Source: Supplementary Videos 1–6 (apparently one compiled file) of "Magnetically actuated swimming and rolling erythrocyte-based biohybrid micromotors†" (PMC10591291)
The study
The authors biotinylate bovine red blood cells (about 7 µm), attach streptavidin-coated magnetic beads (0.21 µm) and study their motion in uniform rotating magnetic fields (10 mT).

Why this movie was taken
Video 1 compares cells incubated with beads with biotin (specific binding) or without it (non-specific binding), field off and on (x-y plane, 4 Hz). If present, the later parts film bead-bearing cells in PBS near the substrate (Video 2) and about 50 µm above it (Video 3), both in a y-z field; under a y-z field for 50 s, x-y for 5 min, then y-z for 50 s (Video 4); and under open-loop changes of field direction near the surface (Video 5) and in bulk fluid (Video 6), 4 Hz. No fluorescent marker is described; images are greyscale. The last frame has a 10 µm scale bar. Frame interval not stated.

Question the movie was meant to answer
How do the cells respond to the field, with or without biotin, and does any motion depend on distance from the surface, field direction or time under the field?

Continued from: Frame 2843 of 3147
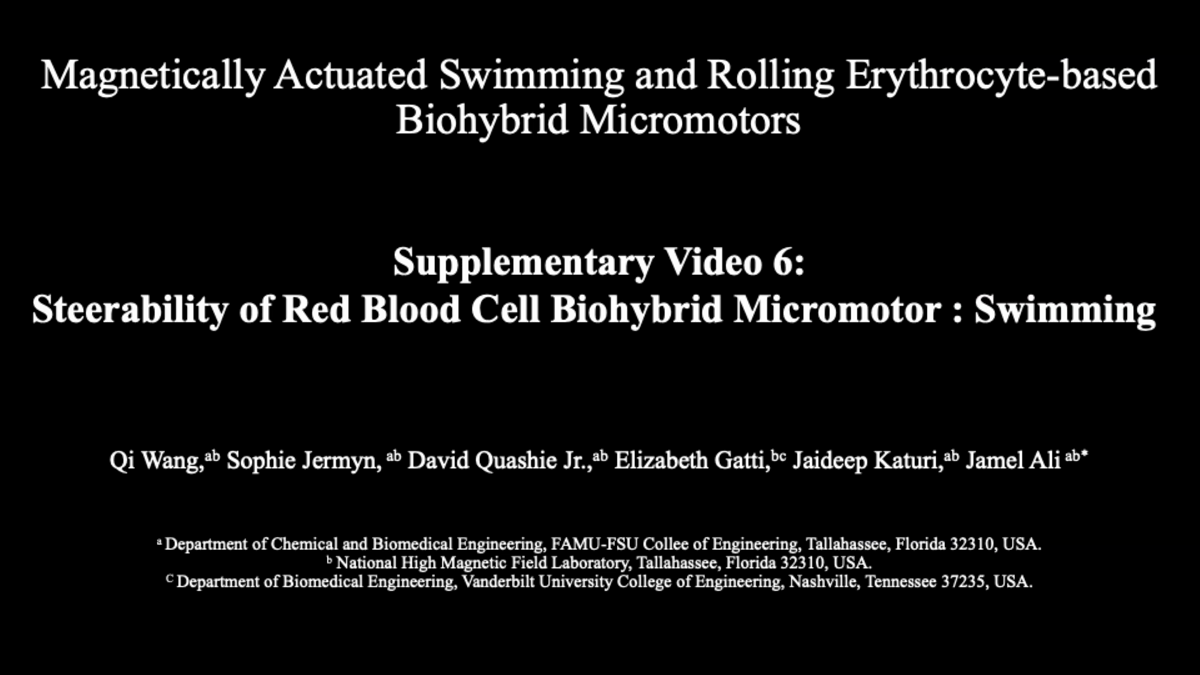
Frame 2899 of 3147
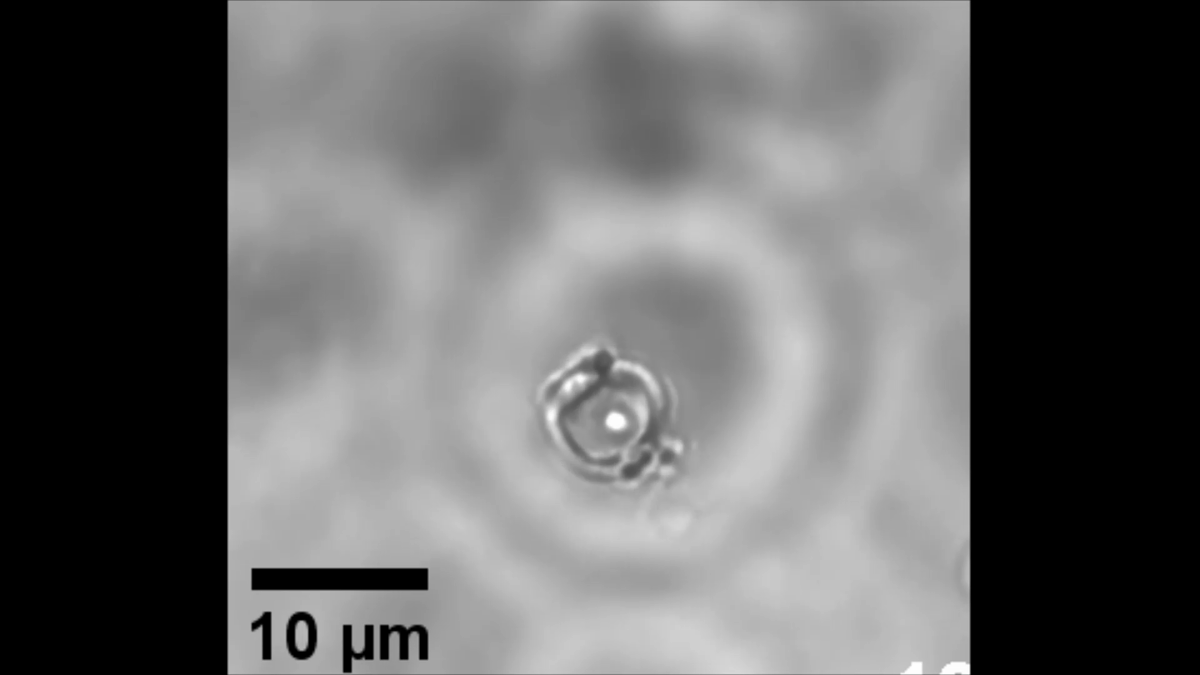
The last test starts with a red cell that probably is well above the wall and carries the kind of lopsided load that swimming needs. It is in sharp focus, while the dark smudges and broad rings around it are strongly defocused, probably other cells lying at a different depth, most likely settled below. That separation supports the bulk-fluid claim but does not measure 50 µm.

The cell is about 7 µm across, with a bright central spot that suggests a rounded, haemoglobin-filled body focusing light. Two dark, granular clumps sit on nearly opposite edges, the lower one larger and projecting outward. They are probably bead clusters, though membrane folds are possible. Unequal clumps could make the cell-bead body chiral enough to turn spin into travel, which a smooth sphere cannot do.

The clumps also give two orientation marks for following turning. This single view shows no motion yet, and the defocused bodies could help reveal drift.

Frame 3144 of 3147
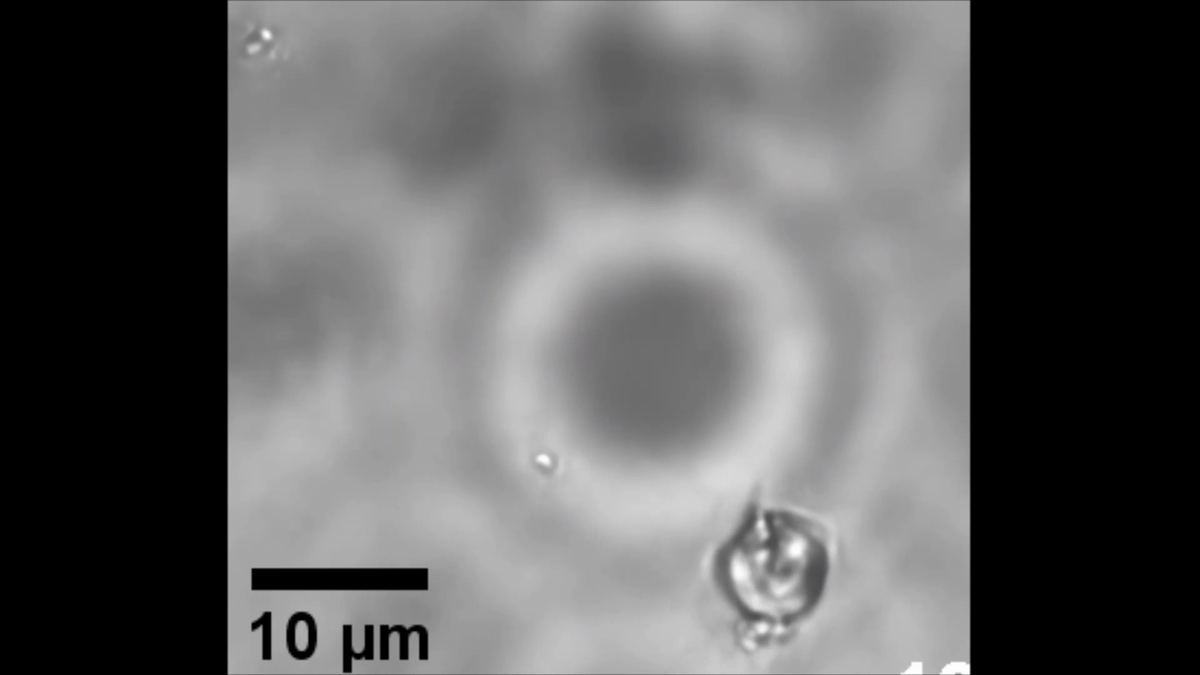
Well away from the wall, the red cell still obeys the field, and its posture points to swimming rather than rolling. It covers roughly 15, 15, 24 and 23 µm in four directions, halting and jittering at each corner before leaving on a new heading. As predicted for a chiral swimmer, its bead clumps lie roughly fore and aft on the legs: they swing round at the turns, whereas the roller carried its patch at the side. The clumps therefore probably mark the spin axis, and unequal loads probably turn rotation into thrust along it.

Steady flow cannot account for this path, but the small particles nearby complicate the reading. One moves broadly the same way as the cell on the first leg, then drifts off; another goes the opposite way for much of the third leg and on the fourth. They travel up to 10 µm or more and change course along with the cell, so they may be magnetic themselves or carried by currents the field sets up. A single shared current would not send them against the cell. My sinking concern also weakens, since the cell stays near focus while the broad ring stays unchanged, unless that ring is dirt on the optics.

The trailing spike at the end may be a bead chain or a pulled membrane tether. Clumps remain visible after every turn, so most of the load probably holds.

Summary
A red cell has no motor of its own. Beads held on its membrane take torque from the rotating field, and the spectrin-supported membrane must pass that torque to the whole cell. Travel then needs a wall for traction or an uneven, chiral load. Times are frame numbers because the frame interval is unknown.

With biotin, many cells began to wobble in place once the field came on, and bead-rich clumps with attached cells turned outright (64–358). Without biotin, cells neither travelled nor visibly turned, although loose bead chains did (358–652). Near the wall, one cell travelled about 66 µm (722–897). In bulk fluid, another moved about 22 µm and slowed (960–1184). A third rolled, wandered under the in-plane field, then rolled again (1247–2584), so it probably kept enough beads to follow the field. A patch-bearing cell rolled a four-sided path near the surface (2647–2836), and a cell with two clumps traced four legs in bulk (2899–3144). No cell visibly lost membrane integrity, but the patch-bearing roller's outline alternated between round and triangular.

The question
Largely answered for field direction and biotin, less so for distance. Paths bend sharply near the surface (2647–2836) and in bulk (2899–3144), and travel becomes straighter and about four times faster when y-z rotation replaces in-plane rotation (2045–2584). Time under the field did not abolish rolling: the two rolls covered about seven and six diameters (1247–1646, 2444–2584), although individual beads were unresolved and drift contributed. Biotin matters: about two in five biotin cells wobbled individually with the field on, against almost none without it, though net travel was small in both. Distance from the wall is less settled. Under the same y-z field, the bulk cell moved at right angles to the near-wall roller (722–897, 960–1184), as swimming along the spin axis predicts if camera axes were unchanged, but flow could also carry it. Video 6 makes steady flow unlikely as the sole cause. Different cells and loads prevent a speed comparison between wall and bulk, and height was not measured.

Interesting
1. The bead patch stayed mainly at the side of the roller (2647–2836), whereas clumps lay fore and aft on the swimmer (2899–3144). Bead position may set the spin axis and so the mode of travel. Moderately sure, with one cell each. High-speed imaging of fluorescent beads, moving the same cell between wall and bulk, would test this.

2. Several no-biotin cells had bumpy edges (358–659), while biotin cells looked smoother (64). Crenation from ATP loss, pH or glass contact could change stiffness and bead contact, confounding the control. Fairly sure of the bumps, less of their cause. Compare sham-treated and biotinylated cells from one donor, with and without beads, by electron microscopy and ATP assay.

3. The patch-bearing roller became triangular or heart-shaped between its rests (2647–2836). This could be a cupped cell seen at changing tilt, or a membrane bent by the bead load. Low confidence in the cause. Label membrane lipid, spectrin and beads separately, and check whether the shape relaxes when the field stops.

